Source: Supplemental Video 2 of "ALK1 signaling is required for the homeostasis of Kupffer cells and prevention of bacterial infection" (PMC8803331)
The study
The authors delete the BMP receptor ALK1, or its downstream partner Smad4, in mice and examine the resident macrophages of the liver (Kupffer cells) and how the animals deal with the bacterium Listeria monocytogenes.

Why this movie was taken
It compares what happens to circulating bacteria in the livers of living, anaesthetised mice. Left panel: Alk1fl/fl littermate control. Right panel: Alk1fl/flClec4fCre/Cre, in which Cre driven from the Kupffer cell gene Clec4f targets Alk1 in these cells. Red: PE anti-F4/80 antibody given intravenously, marking liver macrophages (Kupffer cells). Green: CFSE-labelled L. monocytogenes (Lm), 4×10^7 CFU injected into the tail vein just after imaging began. Confocal intravital microscopy, 20× objective. The methods state one image every 5 s for 25 min; the printed clock runs from 0 to about 21 min 30 s over 300 frames. Scale bar 50 µm.

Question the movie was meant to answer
How do circulating bacteria and Kupffer cells behave towards each other over time after infection, and does this differ between the two genotypes?

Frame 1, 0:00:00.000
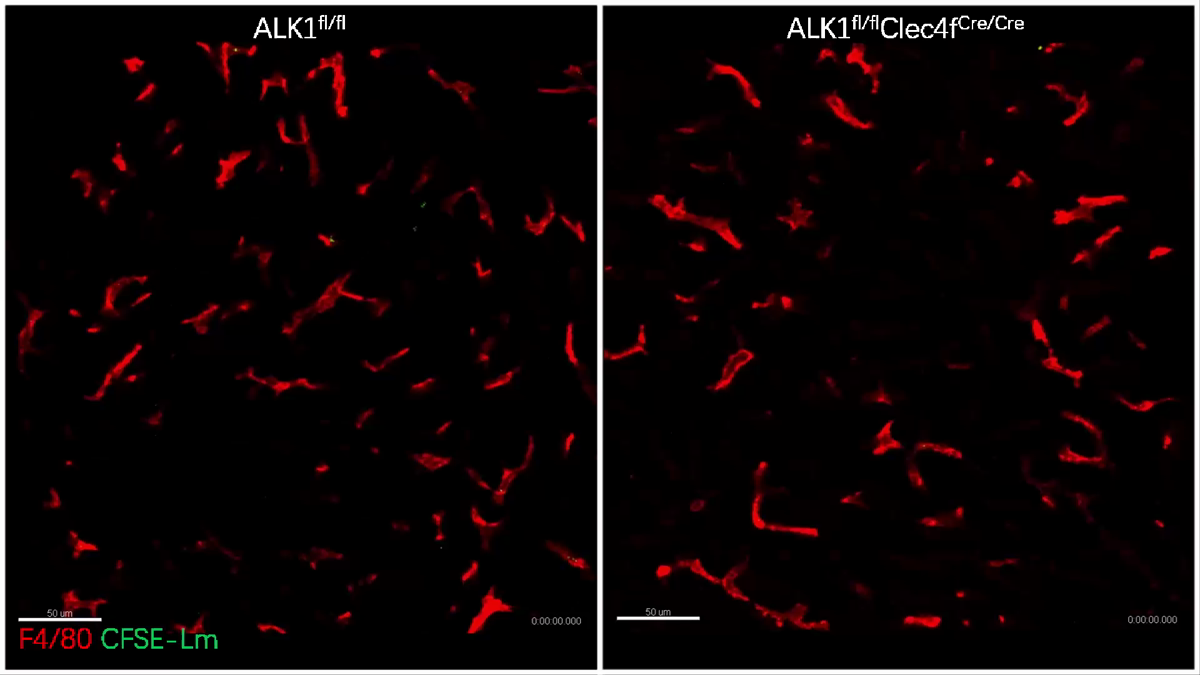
Kupffer cells are the liver's resident macrophages. They sit inside the sinusoids, the capillaries that carry portal and arterial blood past the hepatocytes, where they can seize particles directly from slow flow. In other work, they remove most blood-borne *Listeria* within minutes, helped by receptors such as CRIg that bind bacteria directly or through complement. ALK1 receives BMP9/10 signals, so the experiment asks whether Kupffer cells need this input to catch and hold bacteria under flow.

At clock zero the filter is in place but almost unchallenged. In both livers, F4/80 antibody outlines elongated, bent and branched macrophages, whose shapes probably follow the sinusoids they occupy; the hepatocytes and endothelium between them are unlabelled. The targeted liver still has many F4/80-positive cells, so its macrophages are not simply absent. They look somewhat sparser in mid-field, but one field cannot establish a difference in number, and F4/80 reports neither ALK1 loss nor capture ability, nor whether a cell is an original Kupffer cell or a replacement.

Only a few tiny specks appear in the CFSE channel, some on control macrophages. They could be the earliest bacteria or autofluorescent granules, so this frame is the baseline against which bacterial arrival and arrest can be judged.

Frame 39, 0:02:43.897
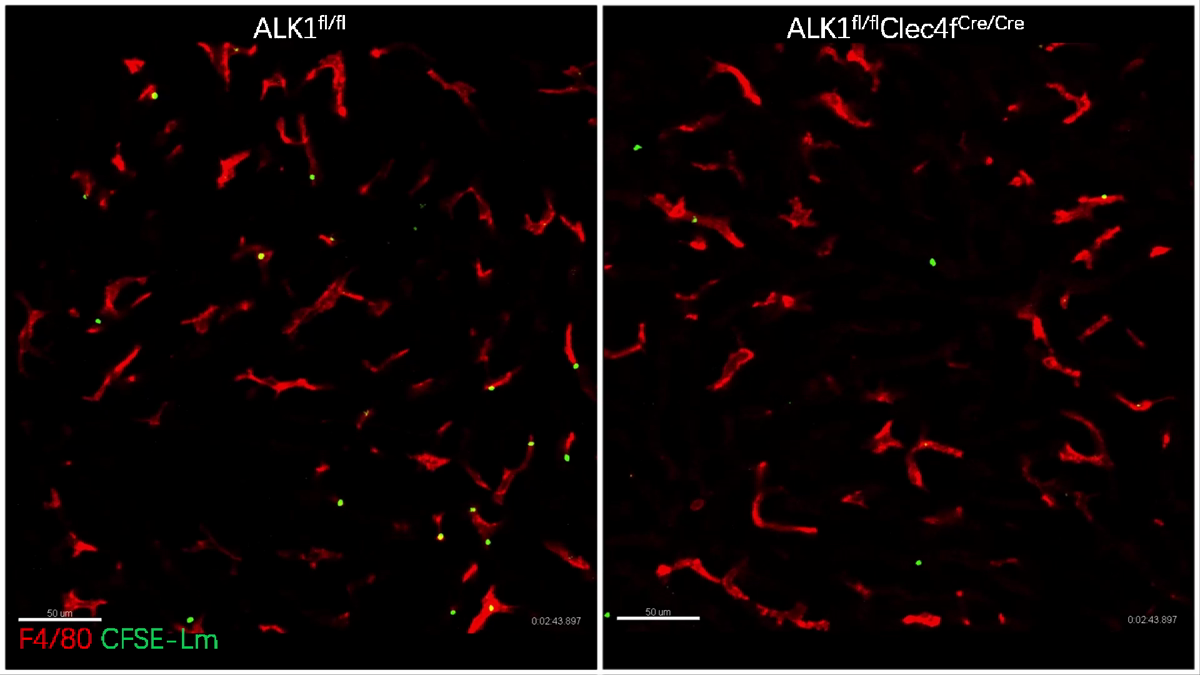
Blood-borne *Listeria* have now reached both livers, and control Kupffer cells are already pulling them out of flow. From about half a minute, CFSE-positive bacteria appear on or against F4/80-positive cells, and several keep the same position for over a minute while new ones join, so about 14 are now held. Holding on against flow implies firm adhesion, probably through receptors such as CRIg, which in other work supports capture in sinusoidal flow (PMC13722319). Engulfment may follow, but overlap at this resolution cannot separate surface binding from uptake. A few bacteria stay put away from any visible F4/80 signal, perhaps held by endothelium or an out-of-plane macrophage.

In the ALK1-targeted liver, most bacteria instead come and go in the spaces between macrophages, consistent with passing through sinusoids. Capture is not abolished: a bacterium has stayed on one macrophage since about 1:55, and another on a second cell since about 2:22. Brief visitors, seen for only one or two images, are about as common here as in the control field (roughly 1.7 per image in each). Bacteria therefore arrive in similar numbers, which points to weaker capture rather than poor supply, though flow speed itself is not measured.

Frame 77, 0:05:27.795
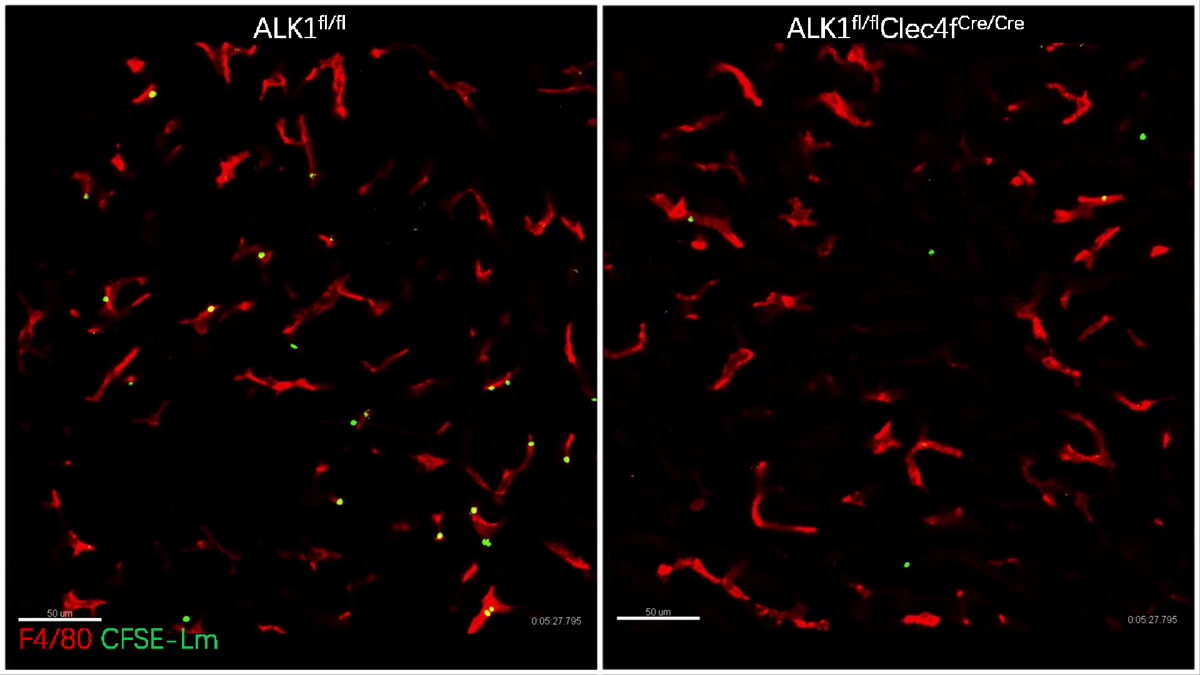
Control Kupffer cells keep adding to a catch they rarely lose. Most bacteria held at 2:43 are still in place, and several more have lodged: one on a macrophage by about 3:39, another beside an occupied cell by 4:31, and a second bacterium next to one already held by about 5:02. The macrophages barely change shape or position, so flow probably delivers bacteria to stationary cells. Capture is not always final: a bacterium at one macrophage's tip for nearly a minute left by about 3:31, probably detached, since the macrophage itself stayed in focus.

ALK1-targeted macrophages keep the same two bacteria but gain no clear new lasting one, although others repeatedly appear nearby. Brief visitors remain as common in this field as in control (about 1.6 and 1.5 per image), so a shortage of bacteria does not explain the difference and weaker capture is favoured. The earlier contrast needs refining: one bacterium away from visible F4/80 persists throughout, creeping only several micrometres, and another has stayed since about 4:00. Endothelium, an unlabelled cell or local stasis could be holding them.

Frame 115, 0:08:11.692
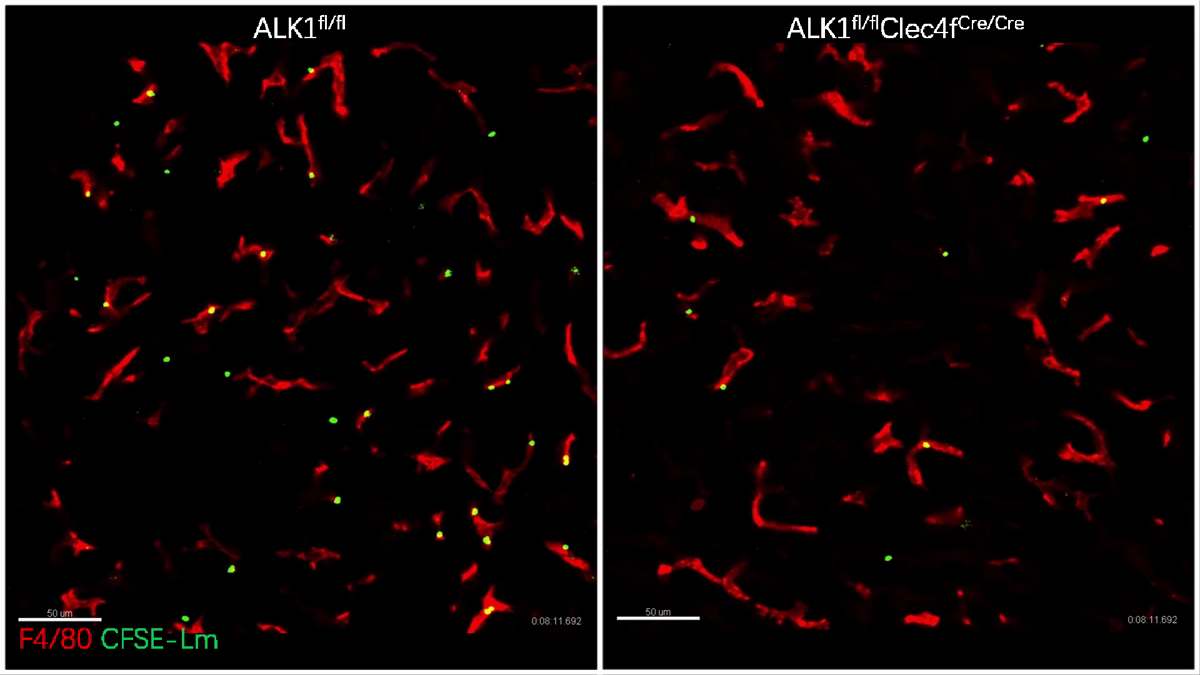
Control Kupffer cells are mostly holding their catch and adding to it. Nearly all the bacteria on macrophages at 5:27 remain in place. One macrophage carries a second *Listeria* from about 7:45, so an occupied cell can still bind more. Other bacteria have lodged where F4/80 is faint or not visible, one since about 7:00 and another since about 7:41. A bacterium beside a macrophage shifted about 12 µm away by 6:23 and then stopped there, so arrest can be lost and regained, probably on endothelium or an unlabelled cell. Several further bacteria seen only now may simply be passing.

ALK1-targeted macrophages keep their original two bacteria, and three more now lie on or beside other F4/80-positive cells. These were absent at 7:45, so they show contact, not yet stable capture. Away from macrophages, one bacterium lingered for about a minute and was gone by 7:45, another slipped about 11 µm, and a further one has just stopped, at about 7:54, in a gap between macrophages. Brief visitors are still about equally common in the two fields, so these macrophages are being offered bacteria and mostly failing to keep them; flow speed remains unmeasured.

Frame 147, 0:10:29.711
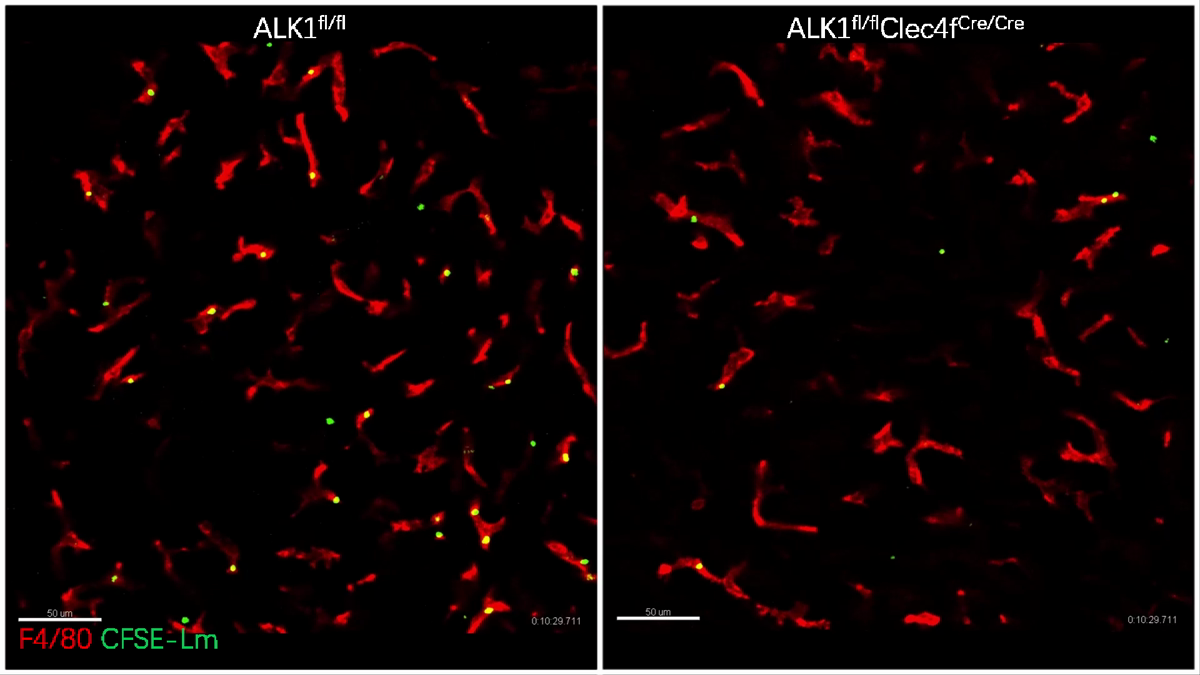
Control Kupffer cells retain nearly all their established catch, while free bacteria become scarce around them. One macrophage has held a new *Listeria* since about 9:12. Bacteria are not always locked in place: one sitting on another macrophage since about 9:00 moved roughly 20 µm along that cell between about 9:42 and 10:04 and stopped again at its side, as if rolling between footholds. The focal plane is clearly shifting in this liver, so some macrophages fade and others come into view. F4/80-positive cells now appear beside some stationary bacteria that had looked unattached, so out-of-plane macrophages probably account for part of that group, and part of the apparent gain is probably bacteria caught earlier.

Brief visitors have fallen to about 0.4 per image in control but stay near 1.5 in the ALK1-targeted field. That fits control blood being cleared faster, although the focal shift could contribute.

ALK1-targeted macrophages show both weak and durable contacts. Two of the three new contacts at 8:11 broke within about 20 seconds, while the third has lasted over two minutes. Another macrophage has held a *Listeria* since about 8:40, and an already occupied cell gained a second by about 9:42. Firm adhesion remains possible, but visible captures stay far fewer than in control despite continued arrivals, so less efficient binding is the likelier cause. Bacteria away from visible F4/80 also linger, having shifted only a few micrometres.

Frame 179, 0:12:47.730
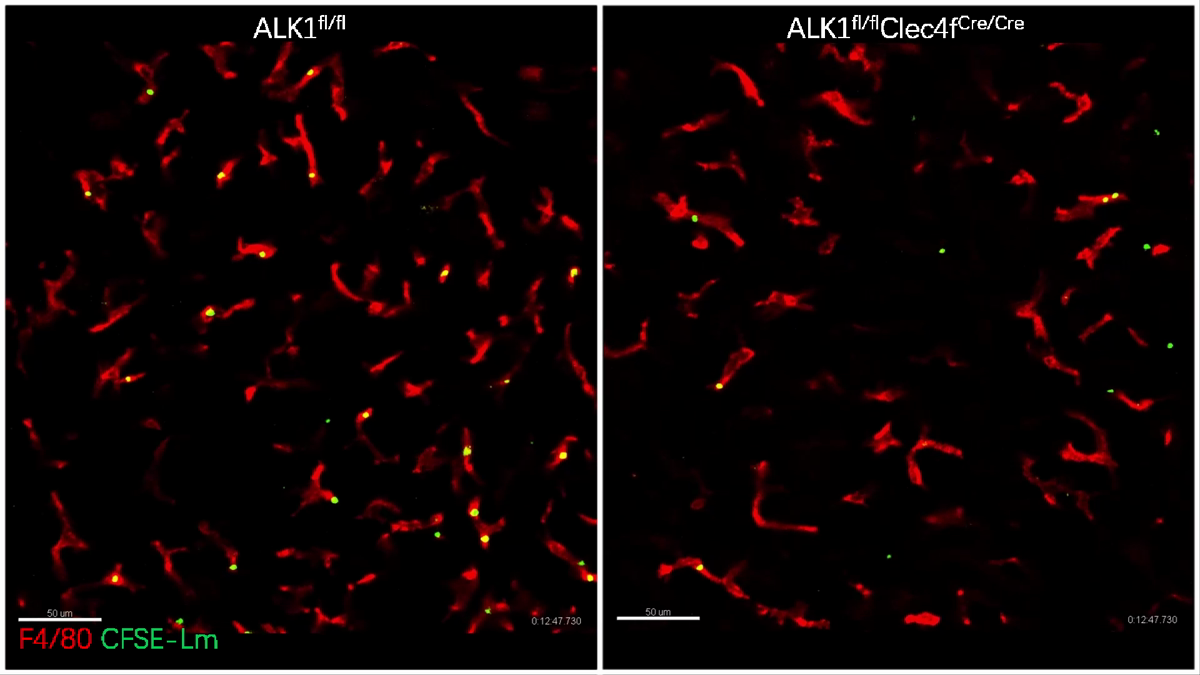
Control Kupffer cells are now mostly holding what they have caught. Nearly all the bacteria on macrophages at 10:29 remain. On one cell that stayed in focus, CFSE grew from faint specks at about 10:21 to a compact spot by 11:17, a probable new capture. CFSE signal on another macrophage also grew from faint specks to a bright spot, but its F4/80 brightened with it and bacteria elsewhere dimmed in place as the focal plane shifted. That gain need not be a new capture, nor the dimming release or killing.

ALK1-targeted macrophages keep all five established bacteria but gain no proven lasting one. Contacts beside two already occupied cells broke within about 20 seconds. Another bacterium has stayed near a macrophage's tip since about 12:13, and one has just appeared beside a different cell.

Brief visitors keep appearing in this liver, at about 1.1 per image against 0.4 in control. Control blood is probably being cleared faster, leaving less to catch. Continued arrivals make absent delivery an unlikely explanation for the targeted cells' small catch, though lower flow could still contribute.

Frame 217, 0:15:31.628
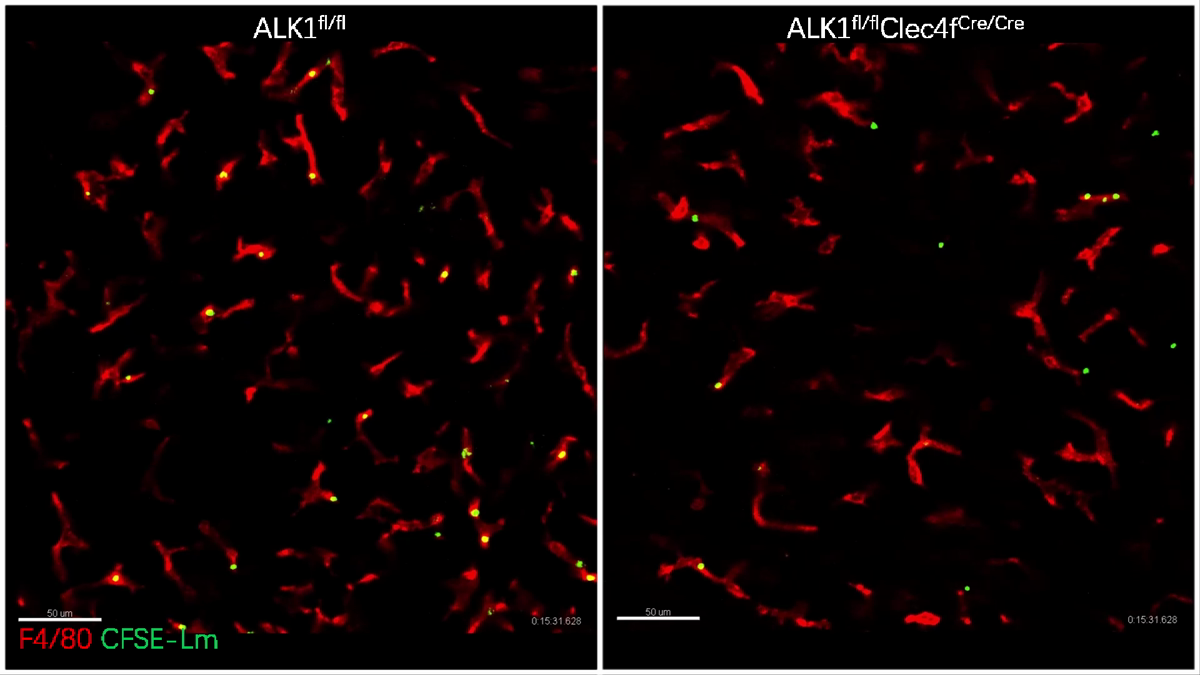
Control Kupffer cells have shifted almost entirely to holding. Essentially every *Listeria* established on them at 12:47 is still there, with only a few new faint specks and no convincing new capture. That fits a bloodstream largely cleared of bacteria, though saturated binding sites could also slow the gain. CFSE on one macrophage alternates between a compact spot and a granular cluster, so it may carry several bacteria viewed at changing focus; this is not evidence of digestion.

ALK1-targeted macrophages also keep all five of their established bacteria, so once adhesion is firm it can last, and the weak step is probably making it firm. The contact that had just appeared at 12:47 was gone by 13:13. The bacterium near a macrophage's tip left at about 14:31 and can be followed to a neighbouring macrophage about 19 µm away, dimming briefly on the way. It covered that distance in about 40 seconds, or 0.5 µm per second. Brief visitors are gone within one or two images, so this was probably rolling along the wall or being carried by an unlabelled cell. An occupied cell gained a third bacterium at its tip by about 14:52, which then slid some 6 µm along it, and another bacterium touches a different macrophage only now. Three still linger away from visible F4/80. Fewer free bacteria now cross this liver too, so its blood is probably clearing, only later than control.

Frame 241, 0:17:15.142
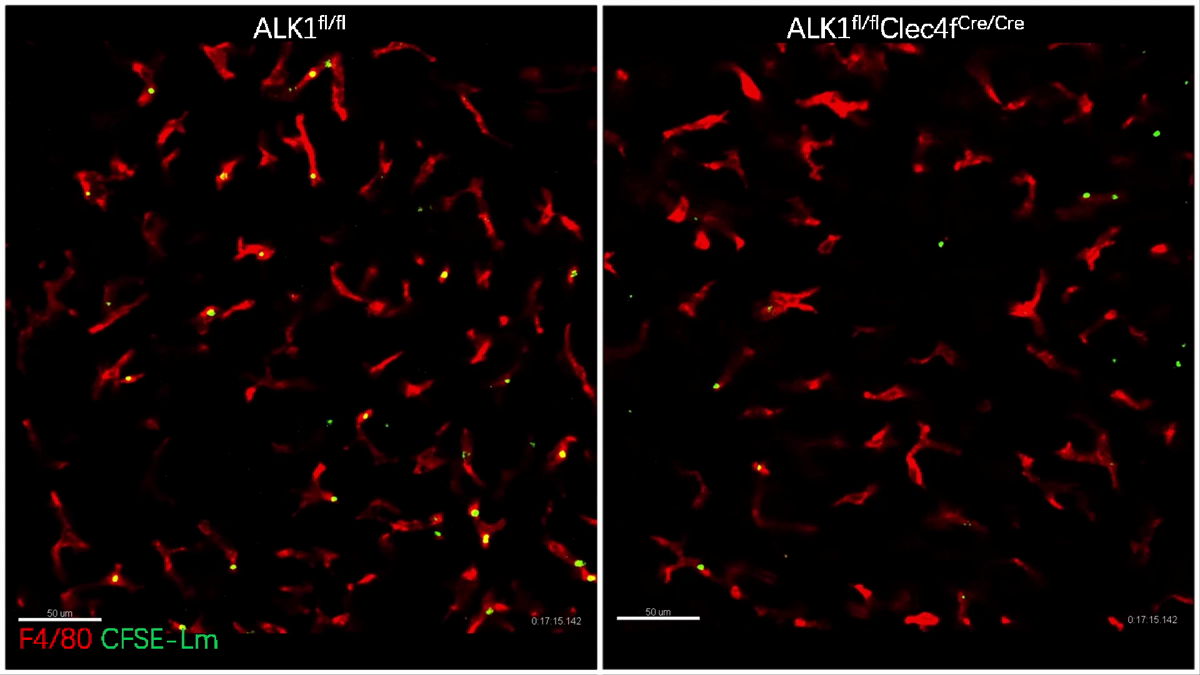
Control Kupffer cells are still holding what they caught. Nearly every *Listeria* on them at 15:31 remains, although some CFSE spots brightened and others dimmed in place. Those changes fit focal shifts better than fresh capture, loss or digestion.

ALK1-targeted macrophages show that contact often fails to become lasting adhesion. A bacterium at one macrophage's tip was gone by about 15:48. The one that had travelled to a neighbouring cell shifted again and was gone by about 16:27. By contrast, the third bacterium gained by an already occupied cell has stayed since about 14:52, so late firm binding does occur. Three of the five established bacteria remain clear. The other two have faded where they sat, one of them between the two still visible on that occupied cell. F4/80 around both dims as the focal plane drifts in this liver, so they are probably out of focus rather than released.

CFSE has brightened on one macrophage and appeared as fine specks on another, possibly late captures but also expected if those cells are coming into focus. New bacteria away from visible F4/80 show that delivery continues. This again favours weak stabilisation of binding, though shear was not measured.

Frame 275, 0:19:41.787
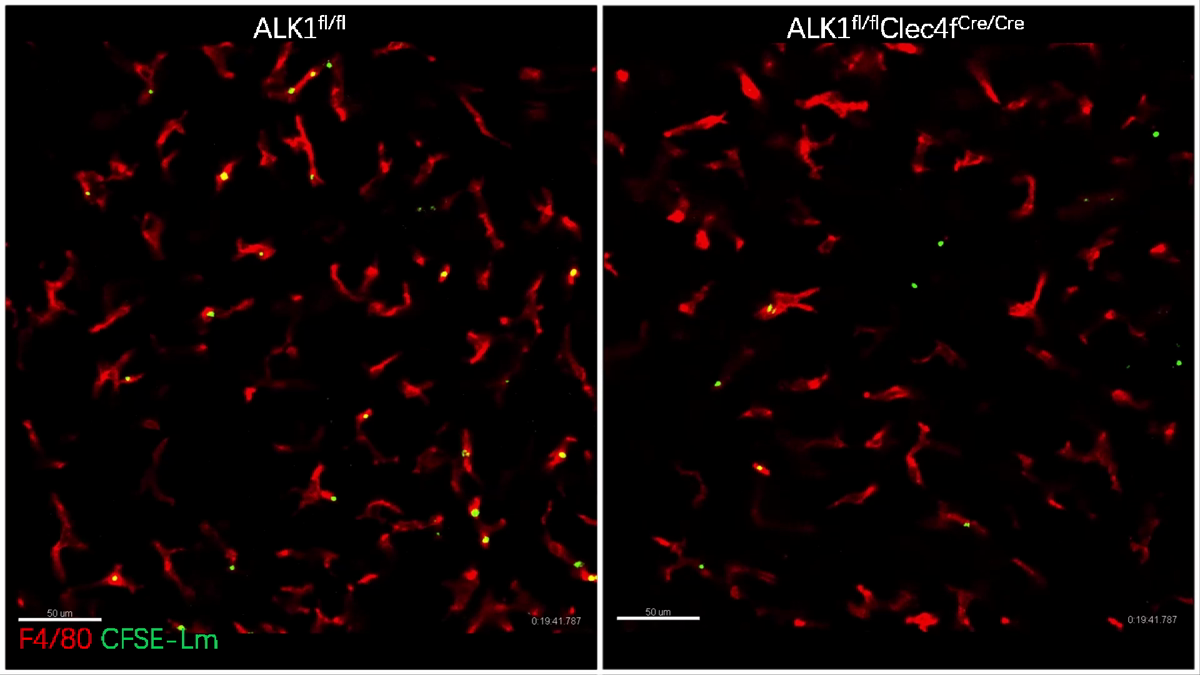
Control Kupffer cells still show most of their *Listeria* in fixed positions, even this late, so attachment or uptake is durable. About 20 of the 26 that were clear on macrophages at 17:15 remain bright. Others fade in place, several as the neighbouring F4/80 signal dims, so their loss from view need not mean release or killing. One macrophage's CFSE specks, present since about 13:30, brighten to a solid spot between about 18:24 and 18:40 as its F4/80 also brightens. That is more likely a bacterium coming into focus than a late capture.

ALK1-targeted macrophages are also drifting through focus. Two bacteria remain clear on cells whose F4/80 has faded strongly, and the two on the multiply occupied macrophage shrink to specks while that cell dims to a faint process. These bacteria have not moved, which shows that one sitting away from visible F4/80 can still belong to a macrophage that has slipped out of plane. CFSE on two other macrophages is brighter from about 18:00 onward as those cells sharpen; late capture or improved focus could explain the gain.

Three bacteria away from visible macrophages remain stationary, probably on endothelium or unlabelled cells, and another appears only now. The targeted liver's bacteria are therefore not all moving freely: the lasting difference is how few its macrophages hold.

